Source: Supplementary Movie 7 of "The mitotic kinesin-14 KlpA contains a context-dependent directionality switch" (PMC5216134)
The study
The authors purify KlpA, a kinesin motor protein from the fungus Aspergillus nidulans, from bacteria and use TIRF microscopy to examine its motility in vitro in several assays, with and without its N-terminal nonmotor tail. There are no cells in the movie.

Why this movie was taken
It is the microtubule-gliding assay for GFP-KlpA-Δtail, a truncated motor (KlpA residues 303–770) lacking the N-terminal tail. The motors are fixed to the coverslip through an N-terminal His-tag and an anti-His antibody, and are not visible here. Taxol-stabilised microtubules labelled with TMR (red) are added, with 1 mM ATP in the buffer. Each microtubule is polarity-marked: dim along its length and at the minus end, with a bright plus end. Single panel, 1 frame per second; the printed clock runs from 00:00 to 01:23 (min:sec). Scale bar 5 µm.

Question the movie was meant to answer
Do microtubules move over a surface coated with the tailless motor and, if so, which end leads, and what does that say about the motor's direction?

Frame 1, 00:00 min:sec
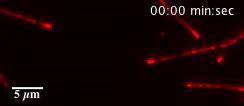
Surface-bound kinesin-14 motors are holding polarity-marked microtubules, and the experiment asks which way the motor heads push them. Each GFP-KlpA-Δtail molecule is tethered by its N-terminus, leaving its C-terminal motor domains free to bind tubulin, hydrolyse ATP and generate force. Because the motors cannot travel, the microtubule moves instead, opposite to the direction in which the motor would step. A minus-end-directed motor therefore drives the microtubule with its bright plus end leading, and a plus-end-directed motor drives it with the dim minus end leading. Other kinesin-14s, such as Ncd, are minus-end-directed. Removing the tail, which in several kinesin-14s carries a second microtubule-binding site, tests what the remaining motor construct does without it.

At time zero, several microtubules lie flat within the thin TIRF layer, consistent with capture by the motors. Four have a bright plus-end cap in view, and these point in different directions, a useful control: flow or drift would carry every filament the same way, whereas motor-driven gliding should follow each filament's own polarity. The isolated bright spot is probably a short, brightly labelled fragment, and the break in the long central filament may be a labelling gap or two microtubules lying end to end. ATP is present, but one frame cannot show whether anything is moving.

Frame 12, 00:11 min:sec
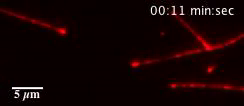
The tailless motors are gliding every microtubule with its bright plus end leading, so the anchored heads must be stepping toward the minus end. All four capped filaments advance about 2.5 µm in 11 s, roughly 0.23 µm/s, along their own axes in different directions, while a faint speck stays put, which rules out flow or stage drift. Bright patches and the gap in the central filament travel with the tips, so whole lattices are being translocated rather than plus ends growing. Similar, steady speeds probably reflect ATP-driven cycling by many motors on each filament, with no obvious stalling.

The isolated bright spot also moves, at about 0.21 µm/s, supporting a short microtubule fragment. A faint shoulder trails behind its bright front, which hints that its plus end leads too, but the fragment is barely longer than the optical blur, so its polarity stays tentative. By the end, the upper filament's plus end has reached the central microtubule; whether it will cross or be deflected is not yet clear. The partial filament at the far edge has glided out of view.

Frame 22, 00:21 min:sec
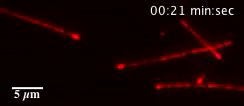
The anchored motors keep pushing every microtubule plus end first, and they carry the upper filament straight across the central one. Its bright plus end emerges on the far side by about 16 s and keeps its heading. Both crossing filaments hold roughly 0.22 µm/s, so neither visibly stalls. Motors elsewhere along each filament probably sustain the drive where the lattices overlap and one is presumably lifted off the surface. The filaments slide past each other without locking or bundling, as expected if the motors are held to glass rather than free to bridge microtubules.

The trailing minus ends of both filaments are now exposed and lack a plus-end cap, confirming the polarity reading. The central filament's rear is as dim as its lattice; the upper filament's rear is slightly brighter than its lattice, but far short of the long, bright segment at its leading end. The central filament's minus end follows the track its body had occupied, showing that the whole polymer is being transported along its axis.

The short fragment, gliding at a similar speed, has just reached the lower microtubule; the outcome of that contact is not yet visible.

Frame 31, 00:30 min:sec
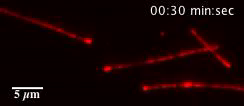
The motors keep driving all four capped microtubules plus end first at about 0.23 µm/s, while the short fragment is captured into the path of the lower microtubule instead of crossing it. The fragment approaches obliquely, at a little over 40°, reaches the lower filament by about 24 s, and then lies along it. From then on it keeps a constant distance of about 6.8 µm from that filament's plus end, so the two travel together.

A short fragment probably contacts few motors at once, so it is easily turned by an obstacle; the longer upper filament, with motors along its length, kept its heading at its crossing. The fragment may be gliding beside its neighbour on its own motors, which would imply the same polarity, or it may be stuck and carried along. Equal speeds cannot separate these.

At the other crossing, the central filament has almost slid clear, with about 1.5 µm of its minus end left to pass, and neither partner slows or is bundled.

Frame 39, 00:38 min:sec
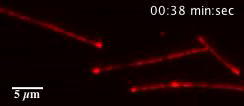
The tailless motors go on driving all four capped microtubules plus end first. Each tip advances about 1.8–1.9 µm in 8 s (0.22–0.24 µm/s) while the faint stationary speck holds its place. Unchanged speed over 38 s implies that neither ATP nor motor attachment is visibly limiting gliding.

The notable event is at the crossing, where the central filament's minus end withdraws past the upper filament. Its protruding stub shrinks into its partner's outline from about 33 s, leaving a T-shaped contact, and the end reaches the crossing at roughly 37 s. It withdraws at the same rate as its plus end advances, and the upper filament stays on its track to within about 0.1 µm beside the contact. Nothing therefore suggests that the ends catch or drag on one another; at 38 s they still touch only because the end is less than half a micrometre from its partner's axis.

The captured fragment stays about 6.7 µm behind the lower filament's plus end as both follow its gentle curve, so sliding between them remains undetectable.

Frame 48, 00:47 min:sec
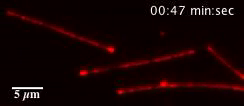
The motors carry the central filament's minus end clear of the upper filament without any detectable hold-up. A gap opens by about 42 s and widens steadily to roughly 2.5 µm. Neither filament slows, and the central filament's length is the same after parting as before contact, so two microtubules that meet on this surface can part without lasting attachment. The upper filament keeps the gentle curve of the path its own plus end took, as expected when motors along its length hold it to its track.

Gliding stays plus end first at about 0.23 µm/s. The filament approaching from the far side now brings its trailing end into view; that end is dim, confirming its polarity too. The upper filament's plus end is leaving the field.

The captured fragment now falls slightly behind its partner: its distance from the lower filament's plus end grows from about 6.7 to 7.1 µm, and it sits about 0.3 µm to one side. If that trend continues, it argues against rigid attachment. The fragment would more likely be held loosely or driven partly by its own motors, although a bright lattice patch just behind it makes its position less certain here.

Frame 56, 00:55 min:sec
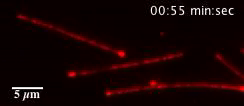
The surface motors now appear to be driving the short fragment along its own nearly straight heading, while the microtubule that captured it follows a curved track away from it. The fragment advances at about 0.22 µm/s against 0.24 µm/s for its partner's plus end, so the lag has grown from 6.7 to roughly 7.3 µm since about 38 s. It now sits over 0.5 µm to the side, because the partner's lattice bends about 6° one way while the fragment veers a few degrees the other. The bright patch beside it belongs to the partner's lattice, riding at a fixed distance from the plus end as it did before the two met. Slippage and divergence together argue against rigid attachment; the fragment is probably steered by a few motors of its own.

Elsewhere the motors hold about 0.23 µm/s, with minus ends trailing at matching speed, so the lattices neither grow nor shrink detectably. The filament from the far side is closing obliquely on the central microtubule, its plus end still nearly 2 µm away. New bright signals appear at the field edge, one along the lower filament, but their polarity cannot yet be read.

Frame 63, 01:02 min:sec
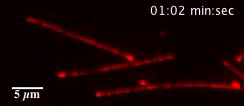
The tailless motors still carry microtubules plus end first at about 0.22–0.24 µm/s, and a newcomer seems to follow the same rule. Its bright cap enters beside the upper filament's departing minus end, with a short stub behind it. A second bright spot comes in along the lower filament, moving the same way at about gliding speed. No dim body of its own can be made out, so it may be another short fragment, and its polarity is unknown.

The captured fragment has stopped falling behind: it now matches its partner's speed and stays about 7.3 µm from the lower filament's plus end. Its bright spot keeps moving outward, from about 0.6 to 0.9 µm off the filament, because it holds its own heading while the partner's track curves away. A sideways shift this small adds almost nothing to the distance along the filament, so the earlier lag was real slippage while the two lay together. Full speed while diverging favours propulsion by surface motors.

The far-side filament's plus end is now less than 1 µm from the central microtubule and has neither slowed nor turned, so their contact is still to come.

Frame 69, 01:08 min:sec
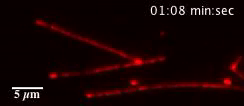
The tailless motors bring two pairs of microtubules into contact without visibly slowing any of the long ones. The far-side filament's plus end reaches the central microtubule at about 01:06 and overlaps it by 01:08. Both filaments still glide at roughly 0.23–0.25 µm/s, but whether the arriving tip will cross or turn cannot yet be judged. Nearby, the newly entered microtubule's plus end meets the upper filament's retreating minus end by about 01:07, trailing a dim body that strengthens its plus-end-leading reading.

The short fragment now shows a dark gap from the lower filament, its bright spot about 1 µm away, yet it keeps full speed. With no visible link, its own surface-bound motors are probably propelling it. The neighbouring bright patch stays with the filament, as it has since before the two met, so it is part of that lattice and not the fragment's rear.

The second spot on the lower filament also peels aside at gliding speed, about 0.25 µm/s. Still no dim body is evident behind it, so it is probably another short fragment, of unknown polarity.

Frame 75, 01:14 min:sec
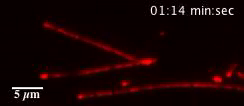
Surface-bound tailless motors now propel the far-side microtubule along the central one instead of carrying it across. From about 01:09 its bright plus end turns out of its oblique path and follows its neighbour's axis, forming about 2 µm of overlap without slowing. The central filament glides the opposite way, so the overlap is antiparallel. Each still moves at roughly 0.21–0.24 µm/s, giving a relative speed near 0.45 µm/s with no sign of locking. The leading tip, ahead of its last motor attachment, is probably flexible enough for the neighbour to deflect it at this shallow angle, then be held along the new path by motors it meets there.

The small newcomer passes the upper filament's minus end, and a gap separates them by about 01:13. Its dim trailing end is now visible, revealing a roughly 2 µm microtubule moving plus end first. The captured fragment, now clear of its partner, runs nearly parallel to it at matching speed, consistent with its own motors propelling it.

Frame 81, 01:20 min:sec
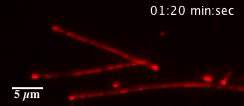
The far-side microtubule's plus end runs off the central microtubule's minus end and swings back toward its original heading, so the neighbour guided it only while the two overlapped. The ends meet at about 01:16–01:17, as expected from two filaments driven in opposite directions, and by 01:20 the bright tip points clear of the track, nearly in line with its own body. My suggestion that motors would hold it on the new path now looks weak. More likely the neighbour acted as a barrier and the stiff, slightly bent tip sprang straight once that barrier ended, with motors ahead then catching it.

Both filaments keep about 0.25 µm/s, and the far-side minus end advances equally, so the overlap cost no visible speed.

The small newcomer, still plus end leading, heads toward the lower filament, less than 1 µm away. The released fragment holds its place relative to its former partner, at matching speed. The upper filament's minus end has left the field.

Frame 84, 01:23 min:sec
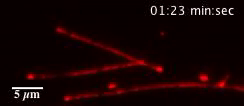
The tailless motors keep every capped microtubule gliding plus end first until the movie ends. The long filaments' tips advance 0.65–0.75 µm in 3 s (0.22–0.25 µm/s), as fast as at the start, with no sign of ATP depletion or motor loss.

At the antiparallel contact, motors draw the two filaments past each other. The far-side plus end now reaches about 2.5 µm beyond the junction, up from roughly 1.5 µm, and the bright overlap shrinks to a compact point. The central filament's minus end has not yet visibly cleared, but neither filament slows.

The small newcomer's plus end reaches the lower filament by about 01:22 and seems to stay there while its minus end still approaches. It may be briefly blocked, but the outcome lies beyond the movie.

The answer is consistent throughout: the plus end leads, so KlpA without its tail steps toward the minus end. The tail's effect on direction, and whether a single motor is processive, require other assays.

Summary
Surface-anchored GFP-KlpA-Δtail motors presumably hydrolyse ATP and push stabilised microtubules along the glass. From 00:00 to 01:23, the capped microtubules glide along their own axes at about 0.23 µm/s, bright plus end first. This is a little below the 0.287 µm/s quoted for this construct [PMC11055046]. Lattice patches and minus ends keep pace with the tips and filament lengths stay constant, so whole polymers are transported without detectable growth or shrinkage. Unchanged speed gives no sign of ATP depletion or motor loss.

Contacts redirect some filaments without visibly slowing the long ones. By about 00:16 the upper filament's plus end crosses the central one, which slides free by 00:42 with no detectable catch. A short fragment meets the lower microtubule at about 00:24, travels beside it, slips back about 0.6 µm from 00:38 to 00:55, then holds its own heading as its partner curves away, and is separate by 01:08. The far-side plus end reaches the central microtubule at about 01:06, follows it in antiparallel overlap from 01:09, then swings back toward its original heading by 01:20. A small newcomer reaches the lower filament at about 01:22, with its fate unresolved.

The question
Yes, the tailless motor moves microtubules, and the bright plus end leads. Because the motors are fixed, their heads must step the opposite way, toward the minus end. The movie answers this clearly: between 00:00 and 00:30 four capped microtubules advance in different directions while a faint speck stays put, excluding flow or stage drift. Uncapped trailing ends are exposed at 00:30 and 00:55, and the rule still holds at 01:08 and 01:23. In the paper's companion movies, full-length KlpA also glides microtubules bright end first, while a plus-end-directed kinesin-1 glides them bright end last, so the polarity marks read as expected. The C-terminal construct therefore supports minus-end-directed motility without the N-terminal tail, and in this geometry the tail does not change direction. Because many motors probably drive each filament, gliding cannot show single-motor behaviour; single tailless molecules are reported to be mostly diffusive, with no apparent directional preference [PMC11055046].

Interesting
1. Collision outcome may depend on angle and length. The upper filament crosses at a steep angle of 55–60°, while the far-side tip is guided at about 30° and the short fragment is turned at a little over 40°. Tip flexibility and motor spacing could explain this. Confidence is low, from single examples; score many collisions at varied motor densities and filament lengths.

2. Antiparallel filaments slide past each other at about 0.45 µm/s relative speed without locking. Loss of the tail is not needed to explain this: in the companion movie, surface-bound full-length KlpA also lets a filament turn along an antiparallel neighbour, slide past and part. More likely, motors held to glass by their N-termini cannot bridge two filaments. The lack of locking is clear, the cause less so; adding soluble full-length or tailless motors would test it.

3. The short fragment glides nearly as fast as long microtubules before contact and as fast after separating, but at only about 0.20–0.22 µm/s for part of the time it lies against its neighbour. Speed may therefore depend little on motor number under low load, with contact adding drag or hiding motors. Confidence is moderate for the speeds, low for the mechanism; a bright front with a faint trailing shoulder suggests its plus end leads, but it is too short to be sure. Measure speed and detachment against filament length across a motor-density series.

